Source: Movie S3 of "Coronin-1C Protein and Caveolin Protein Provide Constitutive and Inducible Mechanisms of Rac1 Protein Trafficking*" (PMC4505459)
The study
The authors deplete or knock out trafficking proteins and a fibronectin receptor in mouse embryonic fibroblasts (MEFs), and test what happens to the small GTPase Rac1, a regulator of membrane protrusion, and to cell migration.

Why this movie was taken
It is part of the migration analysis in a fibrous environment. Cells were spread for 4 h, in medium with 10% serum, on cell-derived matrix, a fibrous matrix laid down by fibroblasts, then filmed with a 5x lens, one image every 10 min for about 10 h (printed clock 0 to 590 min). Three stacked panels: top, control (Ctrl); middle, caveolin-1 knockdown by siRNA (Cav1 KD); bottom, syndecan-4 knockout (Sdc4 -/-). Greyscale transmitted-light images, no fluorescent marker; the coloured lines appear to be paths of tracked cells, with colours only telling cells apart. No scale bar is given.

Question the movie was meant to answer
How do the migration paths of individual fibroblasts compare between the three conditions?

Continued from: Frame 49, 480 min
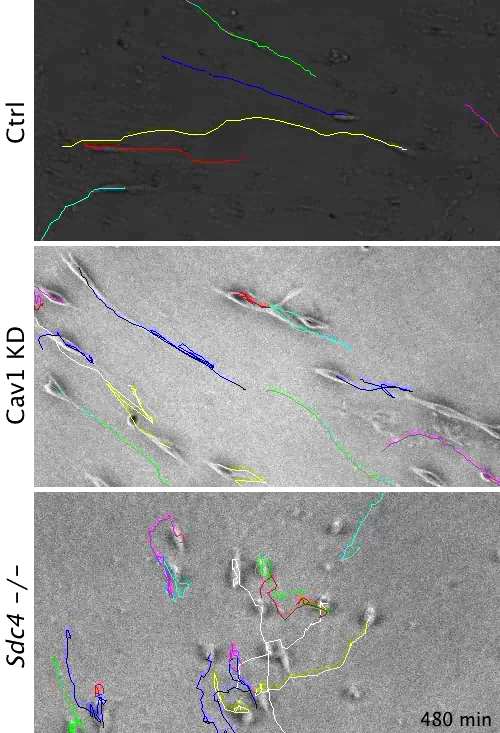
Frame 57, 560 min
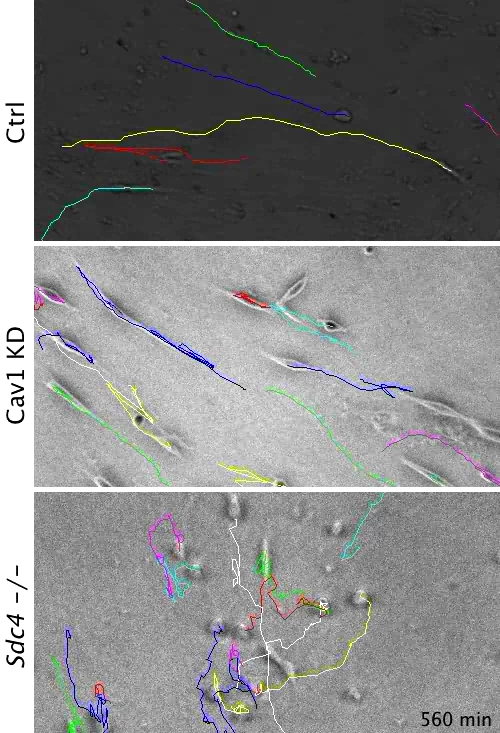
Fibroblasts in both upper conditions reverse along their own axes, so reversal is not specific to caveolin-1 loss. One control swaps its leading end at about 490 min and by 560 min has retraced more than half of its outward line, led by the end that had been its rear. Another rounds from about 510 min without travelling, either entering mitosis or losing grip, while two others continue along the grain.

The caveolin-1-depleted reverser abandons the front it had held for over two hours, and its body glides back down its old path from about 500 min. The cell that had moved inward from the lower edge stalls behind its front at its farthest point. Another, which had already doubled back once, moves abruptly to the edge by 510 min, probably by rear release, and stays compact. The side process near the former pair becomes a separate spindle by 530 min, so it belongs to a third cell, which makes the division suspected at 380 to 390 min more likely.

One syndecan-4-null cell that had shuffled up and down one axis climbs away from about 500 min, whereas the outward runner becomes compact and stalls and others shuffle, so persistence remains uneven.

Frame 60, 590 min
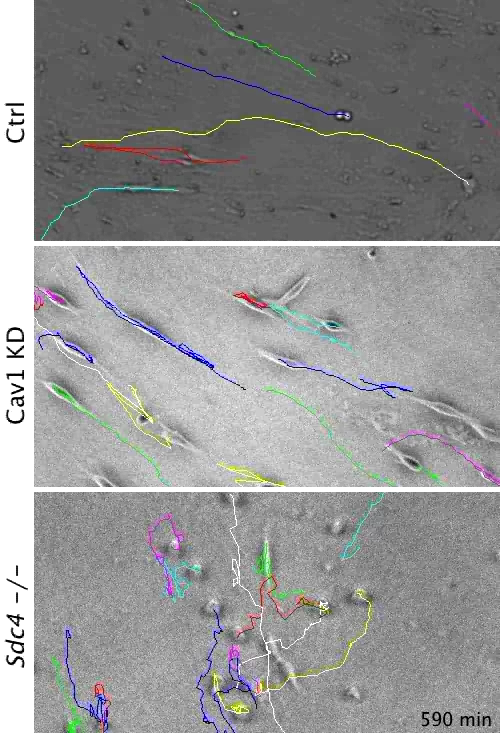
The control fibroblast that had been compact since about 510 min is probably dividing: it still looks like one oval body at 580 min, then appears as two adjoining bright bodies at 590 min. This favours mitosis over lost grip, though the movie ends before daughters respread. The longest-running control ends as a compact body at the tip of its path, another keeps gliding as a spindle, and the reversing one keeps retracing its axis.

Among caveolin-1-depleted cells, one near the right side releases its rear, and its compact body jumps forward along the long leading process it had held since about 500 min. The reverser slides back into the range it had shuttled over in the first hours. The third cell from the former pair stays a separate spindle.

One syndecan-4-null cell climbs out of the field and another advances upward, while the stalled runner hooks back locally.

Overall, the paths look longest and smoothest in some controls, often back-and-forth along one axis after caveolin-1 depletion, and most looping without syndecan-4. This fits poorly confined Rac1 but does not show it; reversing controls, divisions, crowding and few cells make measured persistence essential.

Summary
Fibroblasts migrate on this matrix by gripping fibres, protruding at one end and pulling in the rear; fibres probably set their axis, while Rac1 activity helps choose the leading end. Control spindles mostly ran along the matrix grain. One kept one overall direction for the whole movie, two left the field, and one retraced its outward line from about 490 min. Caveolin-1-depleted cells stayed long and shared a diagonal, moving by jumps (150 to 160 min) or gliding (from about 350 min). One repeatedly exchanged front and rear, holding one front from about 340 min before going back from 500 min; at least two others also doubled back. Syndecan-4-null cells reshaped repeatedly with little travel, and many looped or turned, although some left the cluster directly (from 290 min). Probable divisions interrupted paths in every condition: several depleted cells (by 80, 160, 150, 290, 350 and perhaps 390 min), one null spindle (rounding at 200 min, two bodies from 250 min) and one control (590 min). Rac1 was never visualised, so its role here is inferred.

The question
Partly answered. By 590 min the longest control path has a net displacement of about 0.9 of its length. The reversing control and the repeatedly reversing depleted cell each end at only about 0.2, by rough estimate, so single cells overlap between conditions. Depleted paths are often as straight as control paths but fold back on the same axis. Syndecan-4-null paths are the most varied in heading, with loops and sharp turns beside some direct runs. The 200, 290, 390 and 590 min frames show these differences growing. Earlier work on the same kind of matrix found syndecan-4-null fibroblasts moving randomly, while cells lacking other Rac1 regulators shunted back and forth along fibres (PMC4179493); the depleted cells here resemble that shunting. Few cells, crowding, divisions, exits from the field, tracking switches or lags (200, 270 and 350 min) and unmatched focus prevent ranking. Control grain is visible, but fibre alignment is unclear elsewhere, so the matrix could also contribute.

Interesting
First, a depleted fibroblast keeps its axis while reversing its front, so axis and front-rear choice may be controlled separately. The reversals are clear, the mechanism is not, and a control also reverses, extending a process at its old rear from about 430 min, an hour before it turns. In fibroblasts lacking RCC2, such reversals followed a change of dominant protrusion, not a tail-retraction defect (PMC4179493). A Rac1 biosensor on aligned and unaligned matrix, with caveolin-1 re-expression, would test whether activity switches ends.

Second, likely daughters of a depleted cell respread along the old diagonal and head in opposite directions (290 to 370 min). In HeLa cells caveolin-1 is needed to match the mitotic spindle to adhesion geometry (PMC4910015), so here the fibres themselves, or residual caveolin-1, may pass on the axis. I am fairly confident of the division but less of the inheritance. Nuclear and adhesion labels, on matrix of known orientation, would test it.

Third, a syndecan-4-null cell contracts and re-elongates with little travel (390 to 440 min), suggesting grip that fails to hold a front. Confidence is low, given soft focus, and because another null cell's similar stall (200 to 270 min) was probably a division. Sharper adhesion imaging, traction measurement and syndecan-4 rescue would separate weak grip from unstable polarity.

